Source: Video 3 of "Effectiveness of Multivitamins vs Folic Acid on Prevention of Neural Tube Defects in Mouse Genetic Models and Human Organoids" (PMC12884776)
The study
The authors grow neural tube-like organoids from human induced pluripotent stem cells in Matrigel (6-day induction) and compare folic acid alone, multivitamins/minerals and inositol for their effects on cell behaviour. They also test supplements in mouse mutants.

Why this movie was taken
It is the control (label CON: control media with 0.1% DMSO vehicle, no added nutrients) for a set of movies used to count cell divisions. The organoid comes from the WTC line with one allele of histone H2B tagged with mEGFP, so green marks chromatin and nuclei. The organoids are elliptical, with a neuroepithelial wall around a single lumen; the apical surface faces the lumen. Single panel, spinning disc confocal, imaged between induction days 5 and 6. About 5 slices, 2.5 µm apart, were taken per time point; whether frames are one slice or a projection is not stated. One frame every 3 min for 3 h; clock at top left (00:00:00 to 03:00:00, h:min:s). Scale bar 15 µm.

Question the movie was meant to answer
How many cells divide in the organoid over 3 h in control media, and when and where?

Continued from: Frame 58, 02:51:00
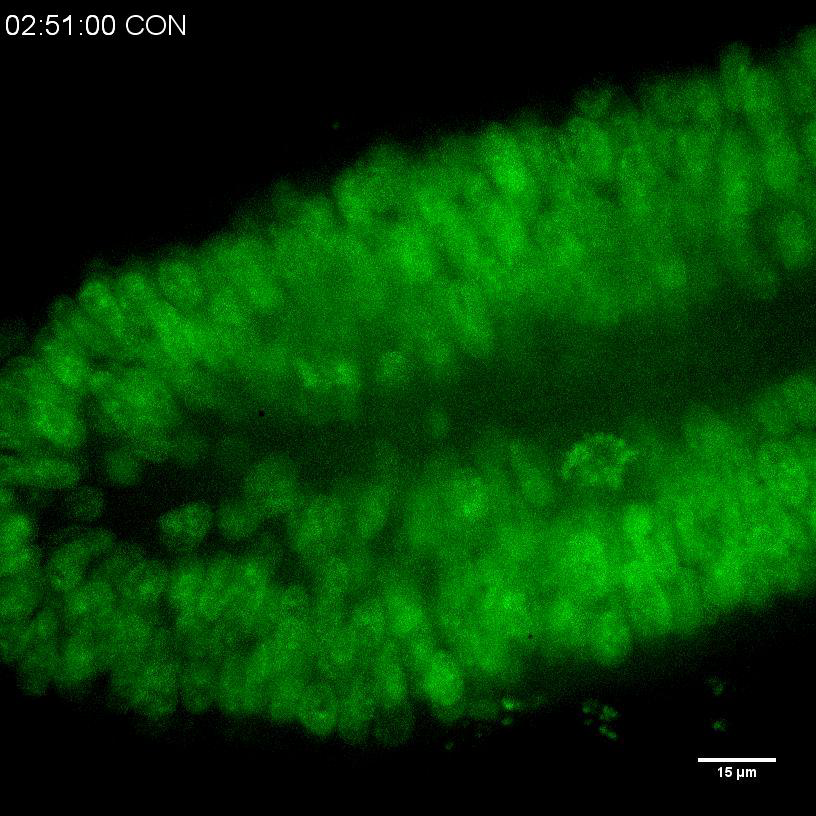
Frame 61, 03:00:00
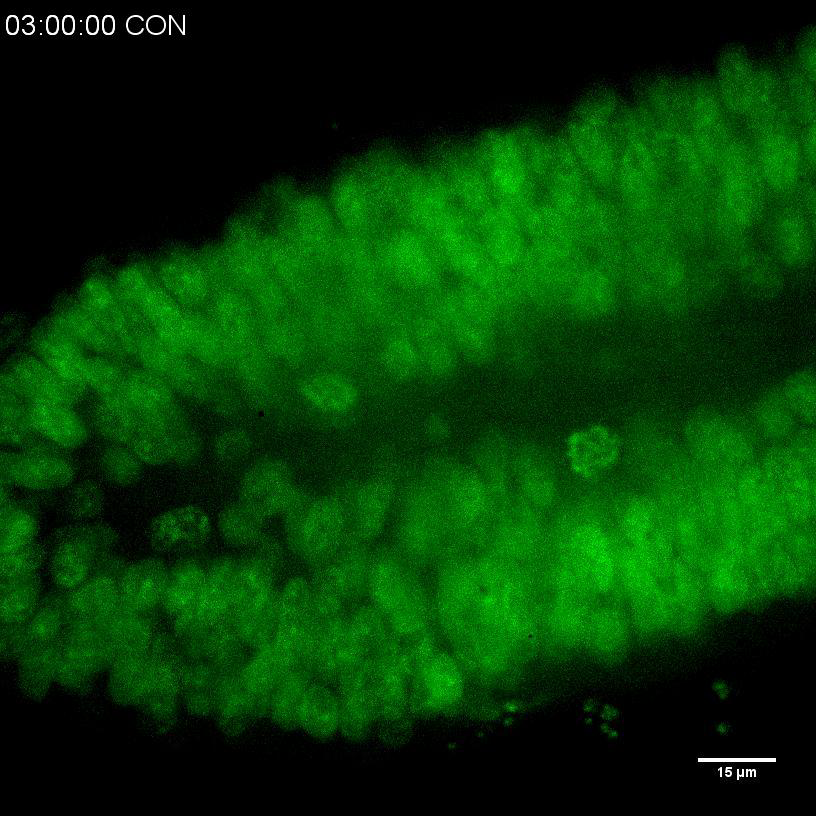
The prometaphase progenitor is still gathering its chromosomes: its open ring, about 10 by 14 µm, tightens to a near-round rosette about 10 µm across by 03:00. Spindle forces probably draw the arms inward. It has spent 27 min since coarse clumping, about what the cell beside the rounded end needed from clumping to anaphase, so delay is not evident, but its division falls outside the count.

In the facing wall, the clumped chromatin becomes a cup by 02:54 and a beaded, hollow oval about 6 by 10 µm by 03:00, having moved about 4 µm toward the lumen. It stays bright and exceeds the nearby daughter nucleus, so it is more likely another cell in prometaphase than a daughter re-forming.

One rounded apical nucleus dims until 02:57 and is coarsely beaded at 03:00 while its neighbour's texture stays unchanged. This is probably prophase, though dying chromatin is possible; the nucleus has sat at the lumen since about 00:48.

Over 3 h I see six clear segregations and four probable ones, all beside the lumen, a minimum given the sampled slices.

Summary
The organoid wall is a pseudostratified neuroepithelium of human progenitors. In such tissues, nuclei generally approach the apical surface before mitosis, divide beside the lumen and move back basally. H2B-mEGFP reports this cycle through chromatin compaction. Most progenitors here stay in interphase, while others divide beside the lumen in both walls. A metaphase cell near the rounded end enters anaphase at 00:03–00:06. Two cells facing each other across the lumen separate their chromosomes at 00:30–00:33, one after reorienting its plate, and a third plate gives sister sets at 00:48. Between 01:24 and 01:54 an edge cell aligns a plate and leaves one re-forming daughter nucleus in view. The best-followed progenitor clumps its chromatin at 01:54, aligns a plate by 02:09 and enters anaphase at 02:21–02:24. A nearby cell in the same wall follows at 02:36–02:39. Another cell condenses from 02:30, rises about 11 µm apically after 02:33, and is still a chromosome rosette at 03:00. Sister sets settle 10–11 µm apart and, where followed, soften into nuclei within about 12–18 min. The daughters then fade from the slice, so basal return could not be followed. Small bright fragments in the basal wall and surrounding matrix probably come from dying cells.

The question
The movie answers partly. I count six clear divisions, at 00:03–00:06, 00:30–00:33 (two), 00:48, 02:21–02:24 and 02:36–02:39. Four more are probable: one tilted along the viewing axis at about 00:24; two at the field edge, at about 00:45 and 01:39–01:42, each with only one daughter set in view; and one at about 02:39 beside the last clear division. The pair at 00:00 may come from a division completed before imaging, and the mitoses open at 03:00 are unfinished. Divisions occur in both walls, always apically. They fall mainly in the first 50 min and after 02:20, but with so few events this clustering may be chance. The count is a minimum because few slices were sampled, and it cannot show a nutrient effect without the treated movies.

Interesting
1. Some apical nuclei may wait long before mitosis. One rounded nucleus stays within about 3 µm of one place beside the lumen from about 00:54, and at 03:00 its chromatin beads as in prophase. It was there before the first daughters faded, so it is not one of them and could be in a long G2. In mouse telencephalon, apical nuclear movement in G2 takes about 1.5–3 h on average, with pauses (PMC11659106). Confidence is moderate for the wait and low for G2. Sparse labelling with a FUCCI or PCNA reporter would test this.

2. Progenitors seem to set their spindles along the epithelium. Plates turned steep to the lumen at 00:18–00:27 and 02:15–02:24, and the clear segregations ran along the apical surface; two of the probable ones looked more oblique. In mouse neocortex, astral microtubules reaching the apical and basal cortex, linked through LGN, hold the spindle in this plane (PMC4112548). Planar division could keep both daughters in the wall. Confidence is moderate, because tilted divisions are harder to recognise in one optical plane. Imaging centrosomes and apical junctions in 3D, with LGN or NuMA depletion, would test the mechanism.

3. The rosette at 02:42–03:00 may be a chromosome ring that turned: it looks like a bar at 02:36–02:39 and opens face-on afterwards. Its daughters would then separate along the viewing axis and escape counting, as nearly happened at 00:24. Its 27 min since clumping matches the best-followed cell, so damage or delay need not be invoked. Confidence is low to moderate. Deeper stacks and a tubulin label would decide.

